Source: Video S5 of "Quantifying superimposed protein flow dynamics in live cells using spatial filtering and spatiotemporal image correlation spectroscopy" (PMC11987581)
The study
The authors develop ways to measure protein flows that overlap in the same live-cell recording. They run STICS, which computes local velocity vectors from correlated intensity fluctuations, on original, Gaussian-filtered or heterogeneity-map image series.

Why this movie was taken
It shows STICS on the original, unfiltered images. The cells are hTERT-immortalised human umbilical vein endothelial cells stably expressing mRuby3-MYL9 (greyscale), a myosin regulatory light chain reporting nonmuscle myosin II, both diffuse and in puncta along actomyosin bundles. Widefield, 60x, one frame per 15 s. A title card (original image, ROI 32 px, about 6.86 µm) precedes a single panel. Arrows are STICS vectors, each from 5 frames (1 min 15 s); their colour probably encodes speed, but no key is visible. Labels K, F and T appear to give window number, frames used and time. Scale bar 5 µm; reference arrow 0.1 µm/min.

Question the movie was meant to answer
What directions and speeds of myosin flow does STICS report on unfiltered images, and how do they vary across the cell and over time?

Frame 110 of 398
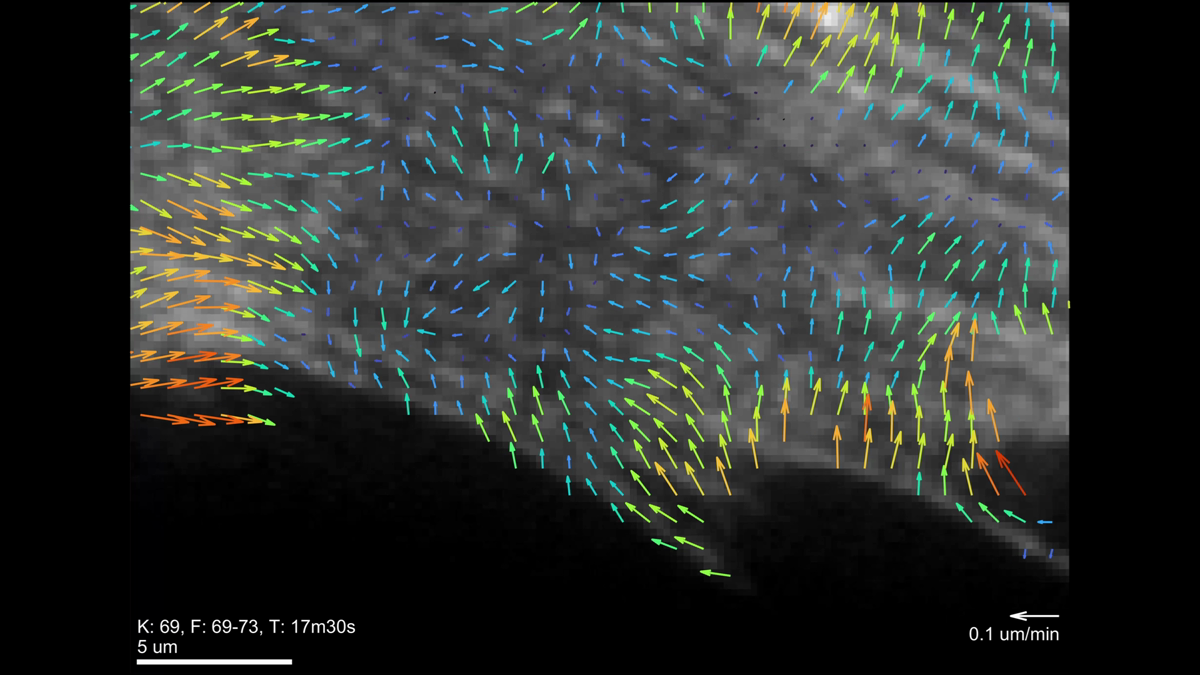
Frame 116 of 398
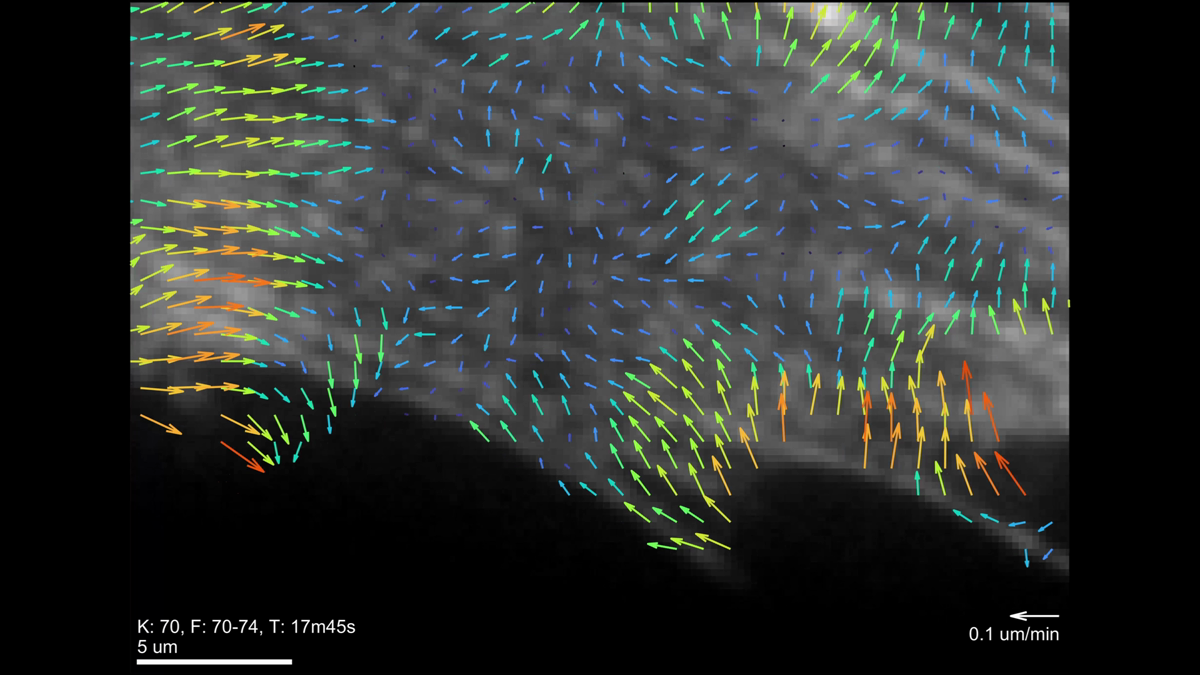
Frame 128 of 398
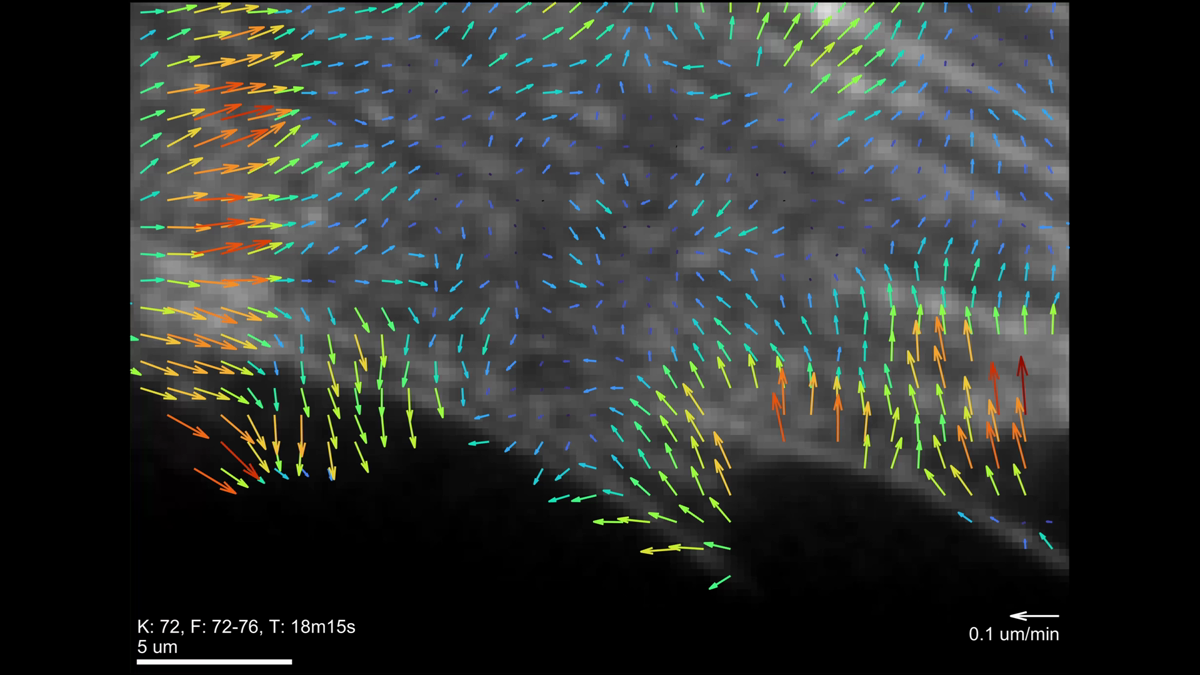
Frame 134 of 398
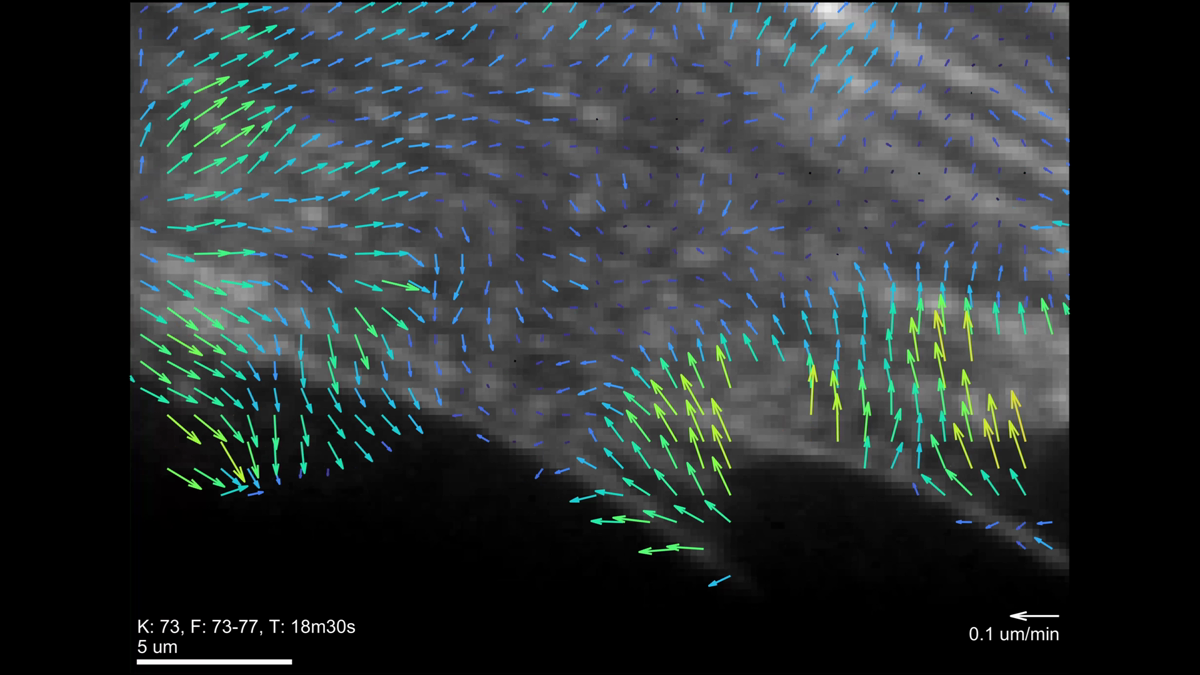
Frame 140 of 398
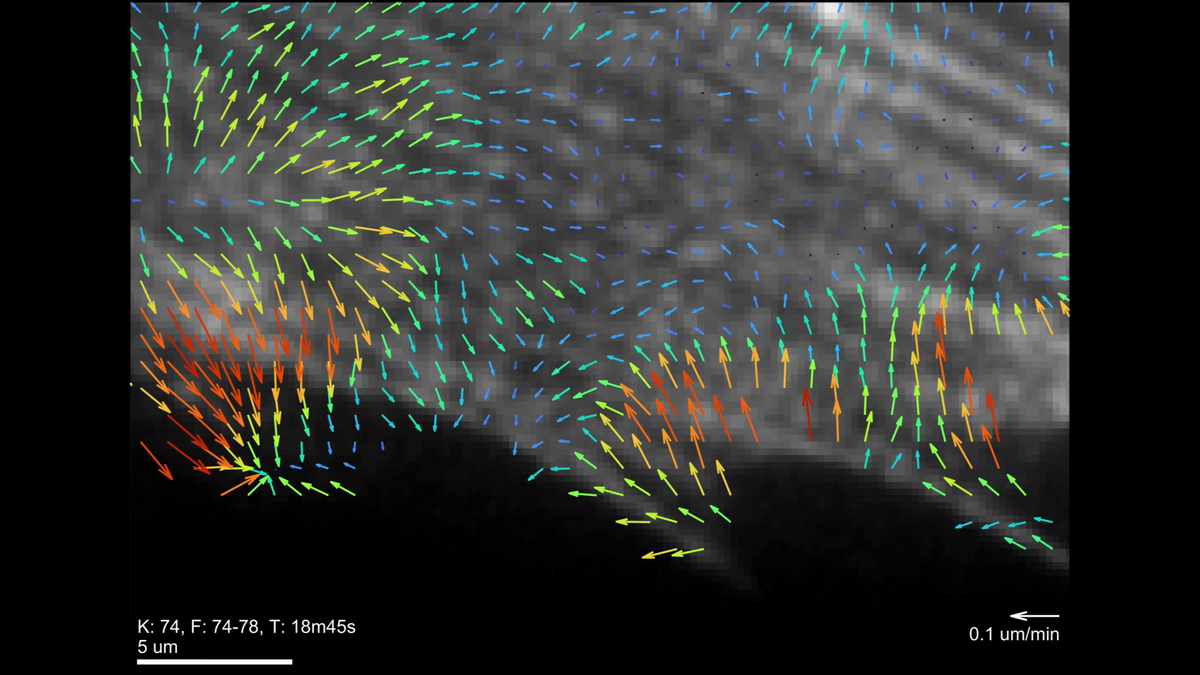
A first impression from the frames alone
A MYL9-poor sheet advances about 2 µm while the myosin-dense margin behind it stays put, then partly draws back. Seen: dim signal outside the patch reaches about 2 µm beyond its 17 min limit by about 19.5 min, while the dense margin beside it moves only about 0.2 µm. The sheet then retreats by 0.3-0.9 µm by 21 min. Known: lamellipodia can extend ahead of the myosin II-containing lamella. Inference: the cell runs one local protrusion and partial-retraction cycle without carrying its contractile cortex forward. MYL9 entering a sheet that was already there, or a focus change, would look similar.

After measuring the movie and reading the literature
Endothelial cell edge puts out a brief sheet
In one blood-vessel lining cell, a dim zone beyond the bright myosin-rich border spreads about 2 µm in two to three minutes, fills with myosin spots and partly pulls back, while most of the border directly behind it hardly moves.

No membrane or F-actin marker was imaged, so whether the cell edge itself advances is untested. What is seen comes from one event in one cell.

At its lower-left free margin, a dim zone appears outside the bright, myosin-rich border, widens for two to three minutes, gains bright MYL9 puncta and shrinks part of the way back (clearer without arrows in s010).

The numbers agree with the first reader. The outer contour moves out about 2.1 µm by 19:30-19:45 and back 0.8-0.9 µm by 21:00, while the dense margin behind it stays within 0.19 µm at level 70. One control margin is flat at levels 20-30; whole-cell brightness and focus show no matching change.

Several measurements cut the other way. The faintest contour moves up to 0.78 µm at a second control, and far background rises slightly and falls again. Dense contours elsewhere shift 1.2-1.7 µm through brightening alone, so contours are not membranes. The border is fixed only behind most of the sheet: it recedes about 1.9 µm just to the left, and late on at the sheet's left end. The zone is MYL9-poor only at first, and its signal spreads sideways from a bright corner.

The best explanation is a local transient lamellipodium in which NMII later assembles, about 80%. A dim front, later filling, then a sharp edge moving inward fit it. The main rival, 16%, is MYL9 entering a thin sheet already present: no sharp edge could be tracked outward. The published heterogeneity map is empty there at 0:00, which argues against a thick pre-existing sheet but not a very thin one.

Sheets beyond a margin occur in 2 of 2 MYL9 cells. In the second cell, s016, two were measured: one advanced and retreated, the other had not retreated by the end, and in both the dense contour moved too. The fixed dense margin therefore holds in 1 of 3 measured sheets and is not a general rule.

The parts of the source paper read do not discuss the sheet and call the cells nonmigratory; Figure 4C displays it as an uncommented magenta patch. The biology is already known: stationary HUVECs repeatedly form and withdraw local lamellipodia, and cycling or perimeter-travelling lamellipodia are described elsewhere. What remains is a caution, by inference: STICS vectors at this margin may partly report changing cell shape. The pairing with a receding myosin-rich margin rests on one event.

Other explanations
1. MYL9 fills a thin sheet already present at 17 min: 16%. For: diffuse early edge; a weak step near 14.7-14.8 µm at 17:15-17:45 (5 grey levels, near noise); spread from a corner; level-70 contours elsewhere shift by brightening alone. Against: HM panel empty there at 0:00, though low signal or a mask could hide a thin sheet. The later retreat of a sharp edge does not tell the two apart for the advance phase.
2. Focus change or haze: 3%. For: level 12 moves up to 0.78 µm at a control; far background rises 1.7 to 5.2 then falls. Against: these changes are far smaller than the sheet's; levels 20-30 barely move at x=500-600; focus metric without trend.
3. Drift, scaling, compression or arrows: under 1%. Arrow-free s010 shows it; shift is inward; whole-cell intensity nearly constant.
4. Second cell or debris: under 1%; the zone is continuous with the margin (inference).

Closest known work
Nearest: PMC4320108 (opened, passages): stationary HUVEC continually form and withdraw local lamellipodia around the perimeter, measured by kymograph; blebbistatin nearly abolishes them. Differs: GFP-actin and confluent monolayers, not MYL9 at a free margin. Left as new: only the view with MYL9, of one event.
PMC3914813 (opened, passages): model and review of transient lamellipodia, citing perimeter-travelling protrusions and Burnette et al., where lamellipodium evolves into lamella during retraction (cycles about 10 min). Differs: mostly other cells, modelling.
PMC4167701 (opened, passages): local advance and retraction cycles, myosin II behind the lamellipodium/lamellum boundary, suppressed by blocking MLCK. Differs: fibroblasts, integrin marker.
PMC8942371 (search opening only): Rac1/RhoA timing in protrusion-retraction cycles.

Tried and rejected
Single-threshold edge tracking was rejected because filling and advance mix; several levels and edge sharpness were used. Tracking a sharp edge outward failed: it was too weak before about 18:30. Phase correlation showed no outward drift. A longer kymograph for repeat cycles could not be made: Video S3 was not among the five movies opened, and the clips of this cell span K67-83. The s016 scale bar is unlabelled, so values there stay in pixels; s016 also contains at least one repeated frame (minimum frame difference 0.0). The earlier wording that s016 shows 'the same behaviour more plainly' is withdrawn.

